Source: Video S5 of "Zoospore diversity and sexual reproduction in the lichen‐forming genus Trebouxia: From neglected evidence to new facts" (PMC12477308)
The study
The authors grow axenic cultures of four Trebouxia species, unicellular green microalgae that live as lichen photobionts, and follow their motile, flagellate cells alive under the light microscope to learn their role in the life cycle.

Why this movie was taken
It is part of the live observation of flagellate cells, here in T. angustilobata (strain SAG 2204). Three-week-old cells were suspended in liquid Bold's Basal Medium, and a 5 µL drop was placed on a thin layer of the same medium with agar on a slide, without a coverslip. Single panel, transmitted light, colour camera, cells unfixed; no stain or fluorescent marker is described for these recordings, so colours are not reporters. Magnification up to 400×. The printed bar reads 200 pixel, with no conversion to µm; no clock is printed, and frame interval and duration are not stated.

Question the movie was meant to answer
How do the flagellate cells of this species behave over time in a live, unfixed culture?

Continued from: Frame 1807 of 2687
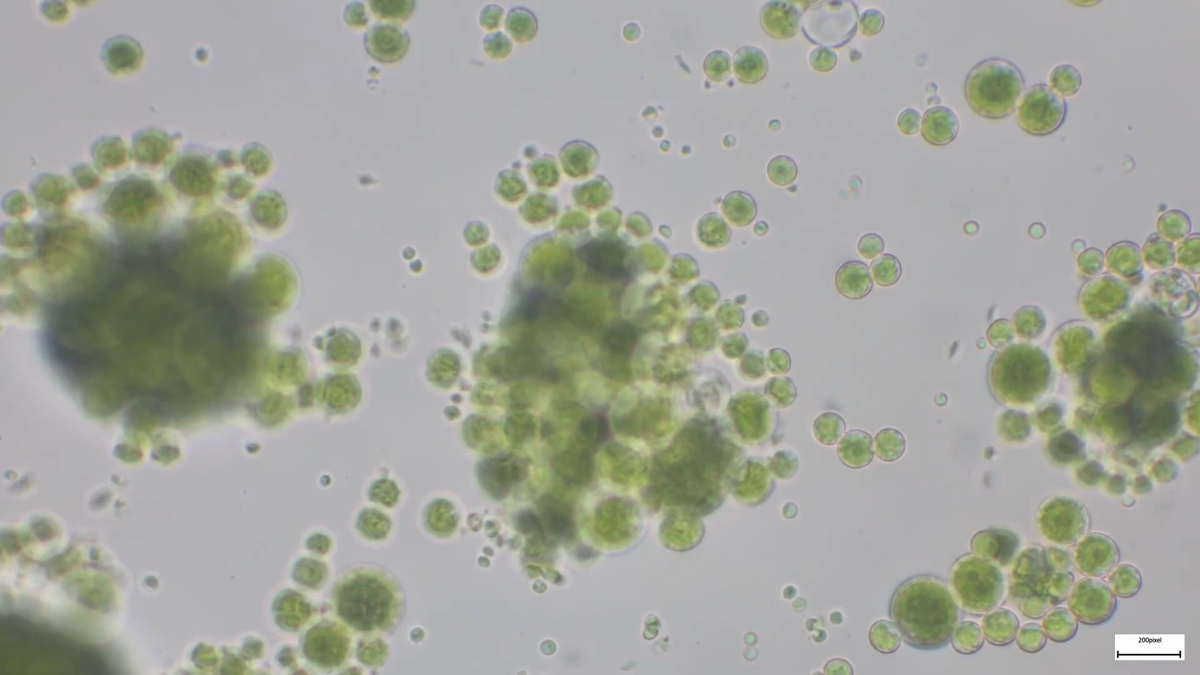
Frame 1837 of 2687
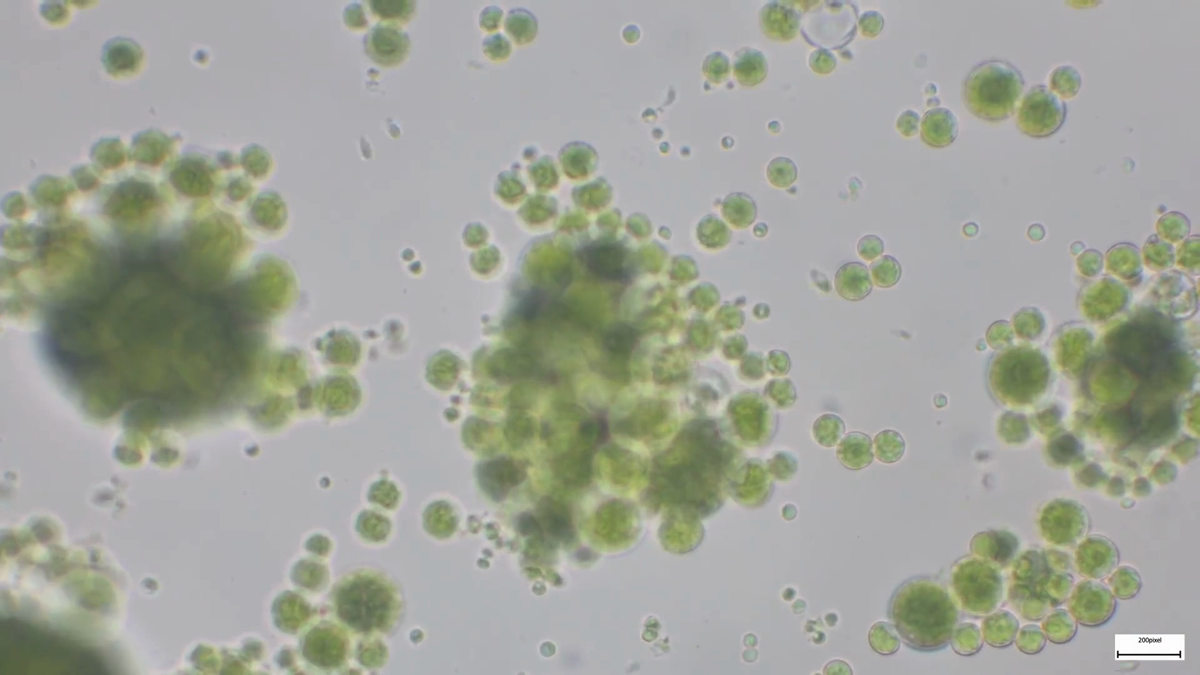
Flagellate cells are still swimming singly through the open film, and the clearest of them now have the tapered outline expected of a naked, wall-less cell. By the end, two slender bodies lie in open water right of the left aggregate's upper edge. Another lies beside the three-cell cluster between the central and right-hand aggregates, with pale contents visible inside its spindle shape. None occupied these places at the start, while the neighbouring walled cells and tiny spheres stay put. The two near the left aggregate are close but separate, so they do not show pairing. No flagella are resolved.

Beneath the left aggregate, one slender body turns beside its small companions but remains there throughout, as a loosely tethered cell would. The small dark body under the aggregate and the isolated sphere barely move, supporting passive attachment.

The round cell off the central aggregate's upper right flank, the probable product of gamete fusion, keeps its even outline. No new pair fuses, and the sporangium-like cell stays closed.

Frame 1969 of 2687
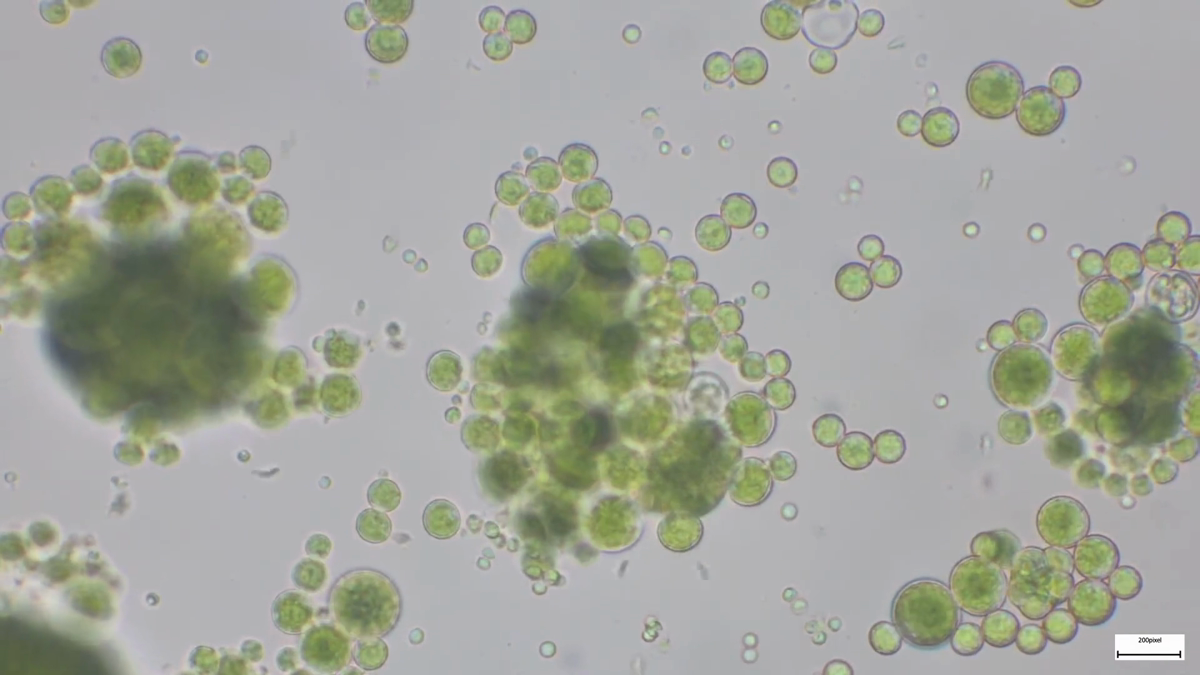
A swimming flagellate cell makes a brief encounter with a stationary body and leaves without fusing. The small dark body just under the left aggregate holds still for most of the interval. Then a slender cell appears right beside it, and in that same step the body shifts a short way. By the end the slender cell lies clear of it and the body stays displaced, neither enlarged nor paired. This supports the nudge reading of the earlier contact at this spot, although actual touching is not resolved.

The departing cell is bent, consistent with a flexible, wall-less cell, but two cells end to end would look similar. Other slender cells appear briefly in open water, and some linger off the aggregate's right flank.

The tethered-looking group beneath the aggregate still turns in place. A late refocus sharpens the walled cells' rims, but none changes stage, and the sporangium-like cell remains closed.

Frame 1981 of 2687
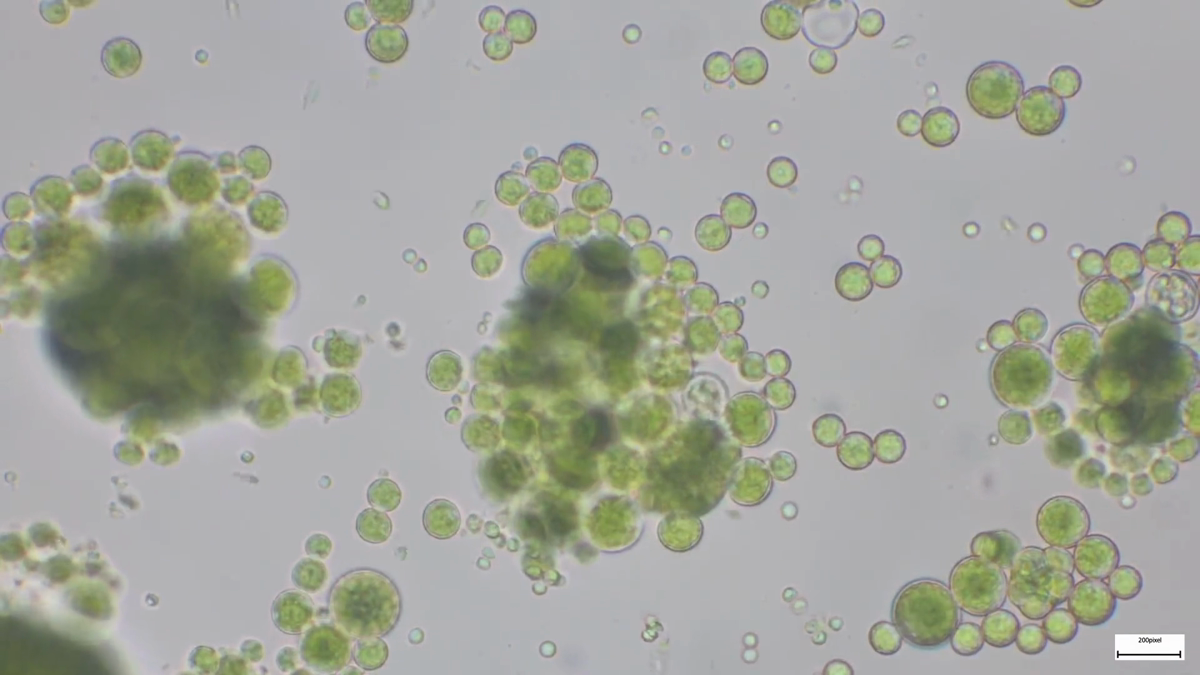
One flagellate cell can be followed as it swims through the gap between the left and central aggregates. A tapered body there advances along nearly the same line at each step, about a body length at a time, while the two tiny spheres beside it stay fixed. Such directed progress against a still background supports self-propulsion, although no flagella are resolved. It travels alone and meets no partner.

The bent cell beneath the left aggregate has not gone far: it loops back under the small dark body, passing right beside it and still lying close at the end. The body neither enlarges nor keeps a partner, so repeated close passes do not lead to mating here. The bending, seen from step to step in one cell, suits a flexible, wall-less swimmer. The tethered group nearby is looser in outline, but its members remain.

The round, probably fused cell off the central aggregate's upper right flank stays round. In the clear sphere on that aggregate's right flank, granular contents change arrangement between successive moments, too fast for growth: enclosed motile cells or jostling debris could do this. Nothing escapes, and the sporangium-like cell stays closed.

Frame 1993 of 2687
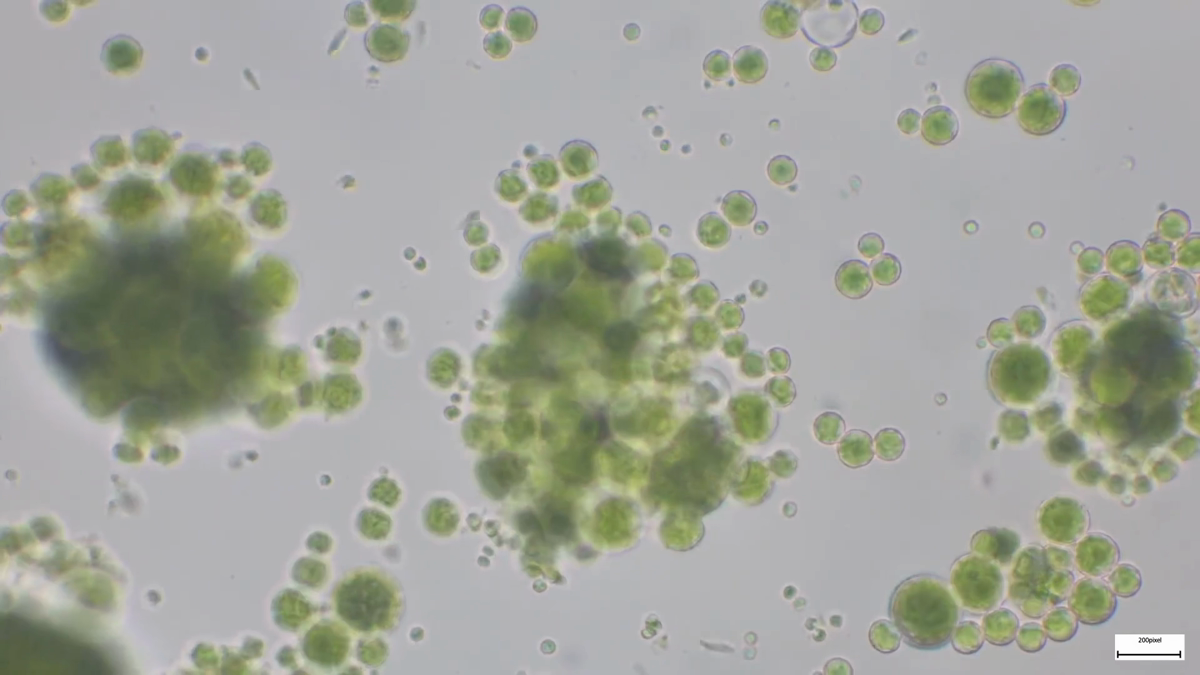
Flagellate cells slow and turn as they swim, and one probable run ends near walled cells. The swimmer between the left and central aggregates takes shorter steps now and changes heading, while its outline shortens, probably as it turns toward or away from the viewer. A slender body beyond the left aggregate's upper edge advances toward the small walled cluster at the top, with shrinking steps, and lies just short of it. Slowing near a surface or a turn in depth could produce this; attachment and attraction are guesses. Beneath the left aggregate, a blurred swimmer comes up against the small dark body once more. Another slender cell appears below the central aggregate, though refocusing may have revealed it. None of these pairs or fuses.

The field-wide refocus blurs the contents of the clear sphere and of the pale-bodied cell beside the right-hand aggregate, so this interval says little about their movement. Nothing escapes from either. The probable fusion product off the central aggregate's upper right flank remains a single round cell, and the sporangium-like cell stays closed.

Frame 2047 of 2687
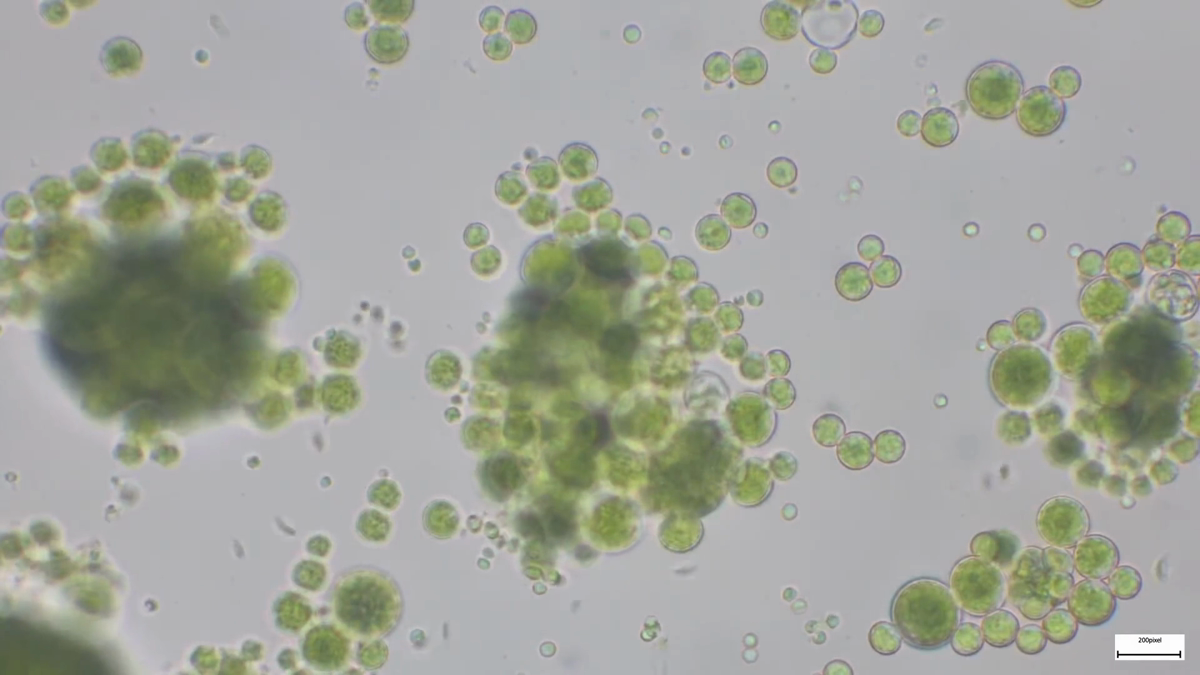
Two flagellate cells come close together without pairing, in the open water beneath the left aggregate. A slender cell appears just above the short chain of small walled cells there, and around frame 2036 two lie side by side, nearly parallel, barely a cell width apart. Five frames later two similar cells lie well apart, one toward open water, and others come and go near the aggregate's right flank. If these are the same two, they approached and separated without fusing, as passing zoospores would. Brief gamete contact that failed is possible.

The body touching the small dark sphere under the aggregate leaves early, and that sphere stays single and unchanged: another passing visit. The slender cell below the central aggregate is also gone, so that pause was not lasting settlement.

Off the central aggregate's upper right flank, the round cell that probably arose by gamete fusion stays single and round, in contrast to these passing contacts. Refocusing makes the granular contents of the clear sphere and pale-bodied cell visible again; nothing escapes from either, and the sporangium-like cell remains closed.

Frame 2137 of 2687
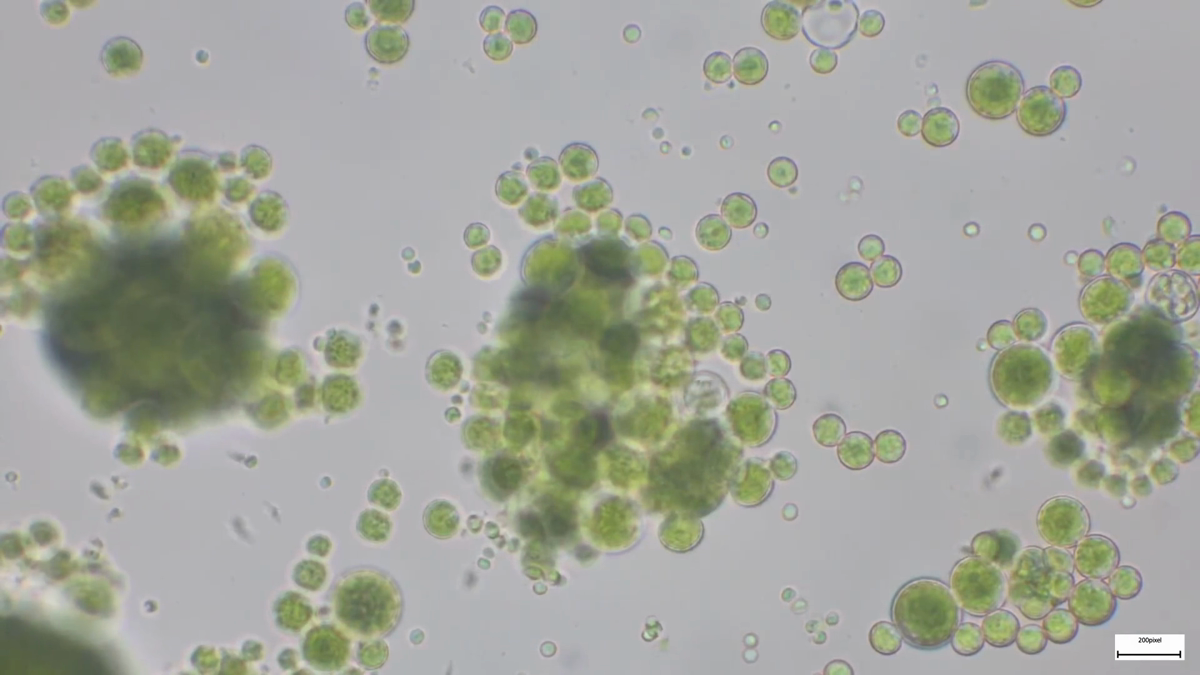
The flagellate cells are still swimming singly and densely in the water beneath the left aggregate, and close approaches there still produce no lasting pair. The two cells that lay side by side are followed by one to three slender bodies, at new places and angles at each step, while the neighbouring walled chain stays fixed. Around frame 2116 two slender bodies lie nearly end to end in the same area. They could be two cells in contact or merely passing; by the end separate slender bodies lie there. A swimmer also reaches the small dark body under the aggregate, which neither shifts nor enlarges.

The group off the aggregate's right flank keeps turning in place, as loosely attached cells would. The probable fusion product off the central aggregate's upper right flank is still one round cell.

The clear sphere's contents rearrange rapidly and those of the pale-bodied cell more slowly while neighbouring rims stay sharp, so the movement is real. The fast churning suits motile cells still enclosed by a mother wall, though small debris jostling in a dead cell is possible; nothing escapes. The sporangium-like cell remains closed.

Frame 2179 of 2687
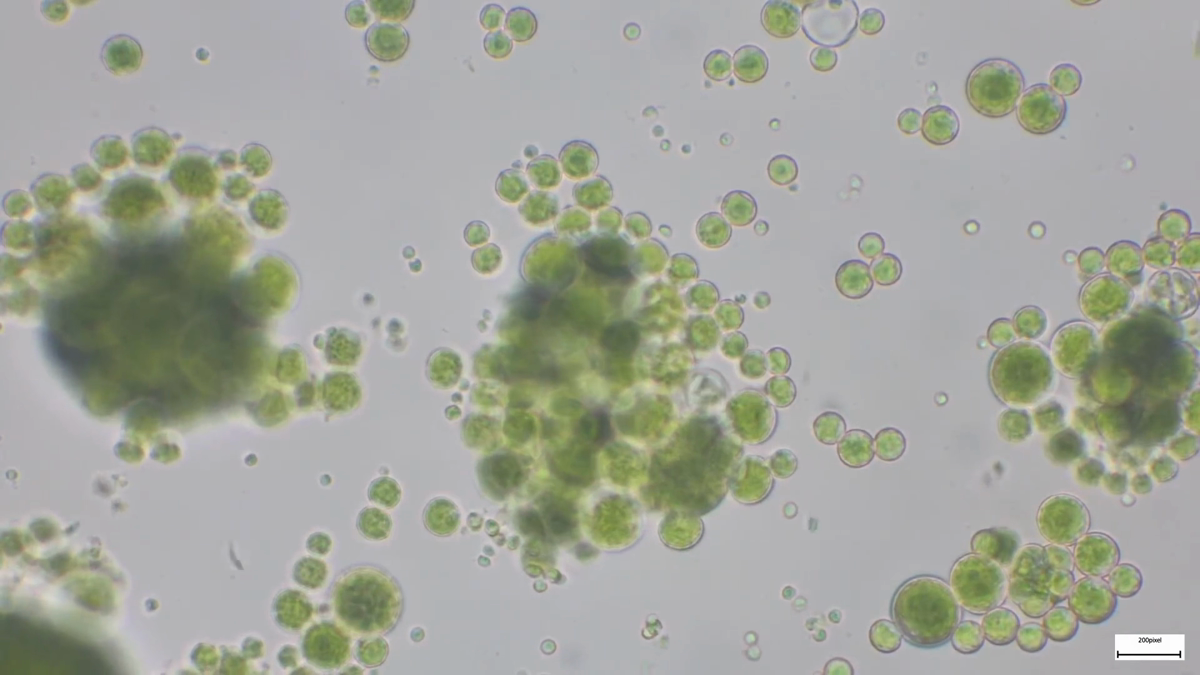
The flagellate cells keep swimming beneath the left aggregate, and their latest contacts again come apart without mating. The slender visitor beside the small dark body leaves almost at once, and that body stays single and unenlarged. Two swimmers in the open water change place and angle, with one soon near the walled chain; later samples show mostly one there, while another slender body turns up along the edge of the lower-left clump. Departure, a change in depth or a stop near that surface could explain the lower count.

The final open-water swimmer is long and kinked, suggesting a flexible, wall-less cell, although two cells end to end are not excluded.

The tethered-looking cell alternates between slender and rounded outlines beside its fixed companions. A spindle-shaped cell tumbling between side-on and end-on views explains this better than repeated rounding up, which settlement would require to last. The clear sphere's contents look rearranged again, but nothing escapes, and the sporangium-like cell stays closed.

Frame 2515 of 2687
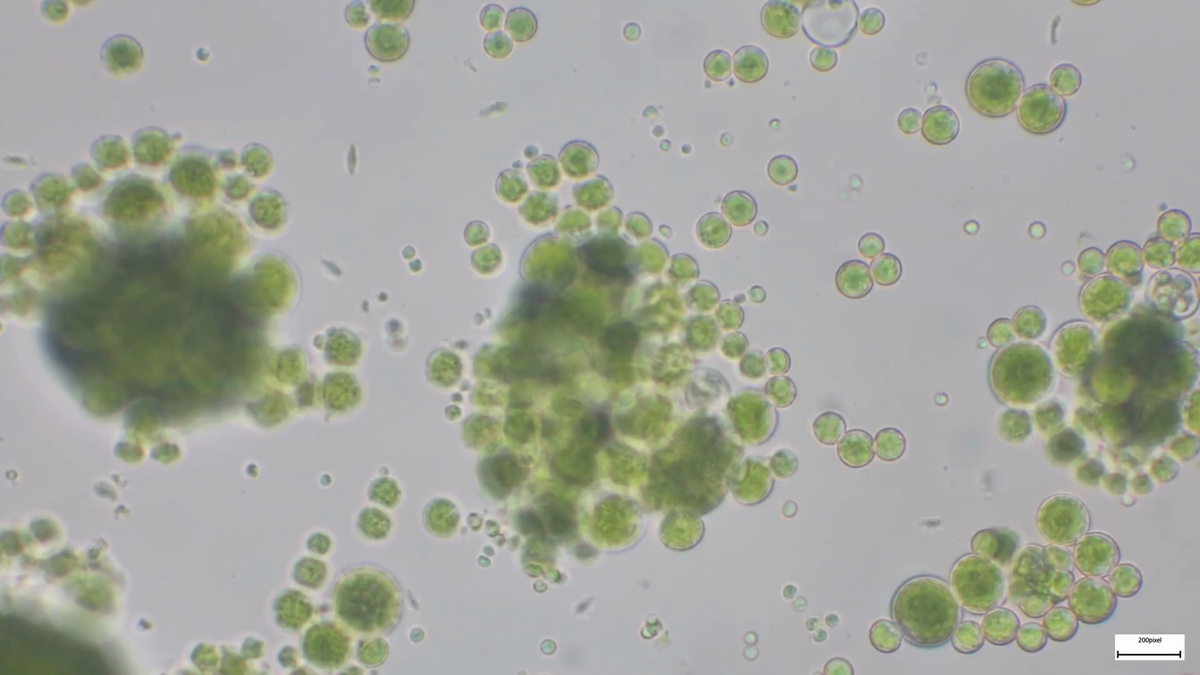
The flagellate cells are now spread through the liquid film as well-separated single swimmers, not crowded beneath the left aggregate. Few show in open water early on. By the end, slender cells lie beyond the left aggregate's upper edge, above and below the central one, near the large walled pair at upper right and beside the sporangium-like cell's cluster. The walled cells' rims stay about equally sharp, so refocusing is a weak explanation; dispersal or arrival from other depths is likelier.

Midway, one swimmer stops along the central aggregate's left flank. It lingers beside two small pale bodies there, then moves to an outlying walled cell and stays against it, turning on the spot. This is the clearest change from free swimming to surface contact, but it does not round up, so settlement is not shown. Off the left aggregate's right flank, a pear-shaped cell likewise pivots beside a small dark companion.

The probable fusion product off the central aggregate's upper right flank stays a single round cell, and no new fusion is seen. The contents of the clear sphere churn on, and those of the pale-bodied cell shift, yet neither visibly releases anything. The sporangium-like cell stays closed.

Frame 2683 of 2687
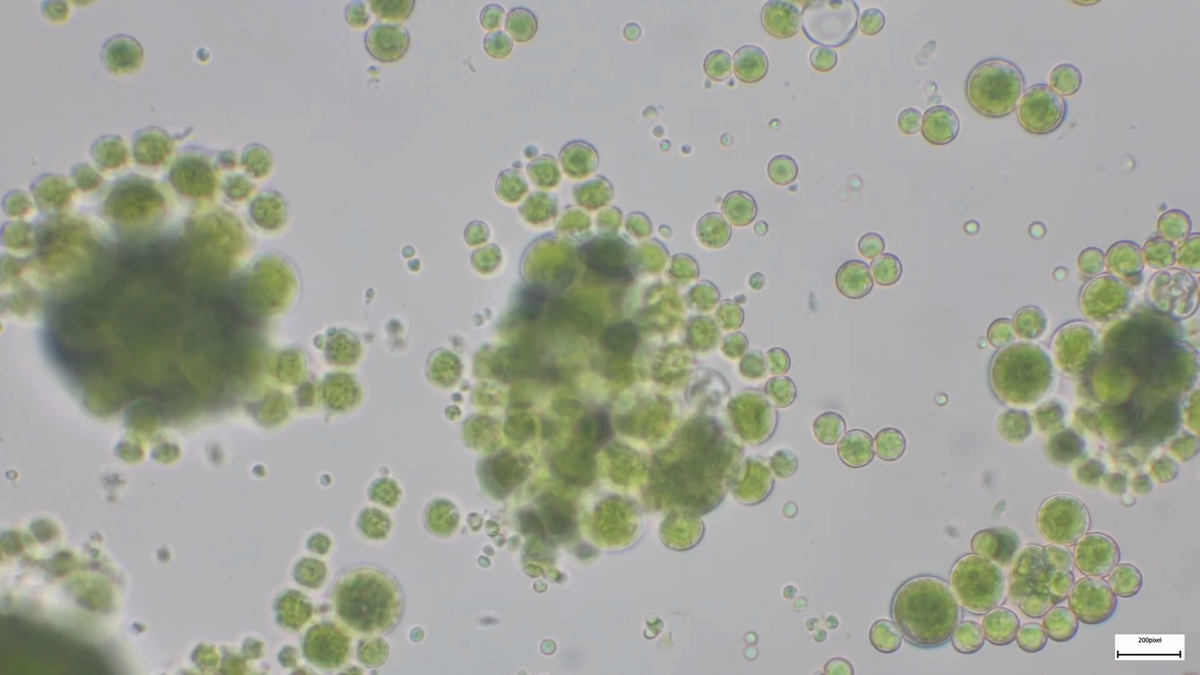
The flagellate cells swim on to the end of the recording, mostly alone. Others appear near the large walled pair at upper right and below the central aggregate. Beneath the left aggregate, numbers rise from one or two to at least three slender cells, then fall again, while neighbouring walled cells stay fixed. This points to traffic through the area, or between depths, rather than lasting dispersal.

Off that aggregate's right flank, one pear-shaped cell remains tethered: it pivots beside a small dark companion, looking round when end-on and tapered when side-on, and by the last frames a fine thread runs from its narrow end to the companion. The thread could be a flagellum or sticky wall material. The two never merge. The swimmer that stopped at the outlying walled cell beside the central aggregate also stays there.

The round cell off the central aggregate's upper right flank ends the recording as it has been since its two-part form was lost: one sphere, larger than any single swimmer's width, with no drawn-out ends. Its persistence favours completed gamete fusion over a passing contact, though one large cell rounding up alone is not excluded and no wall or division is seen. The sporangium-like cell is still closed, so release is not shown.

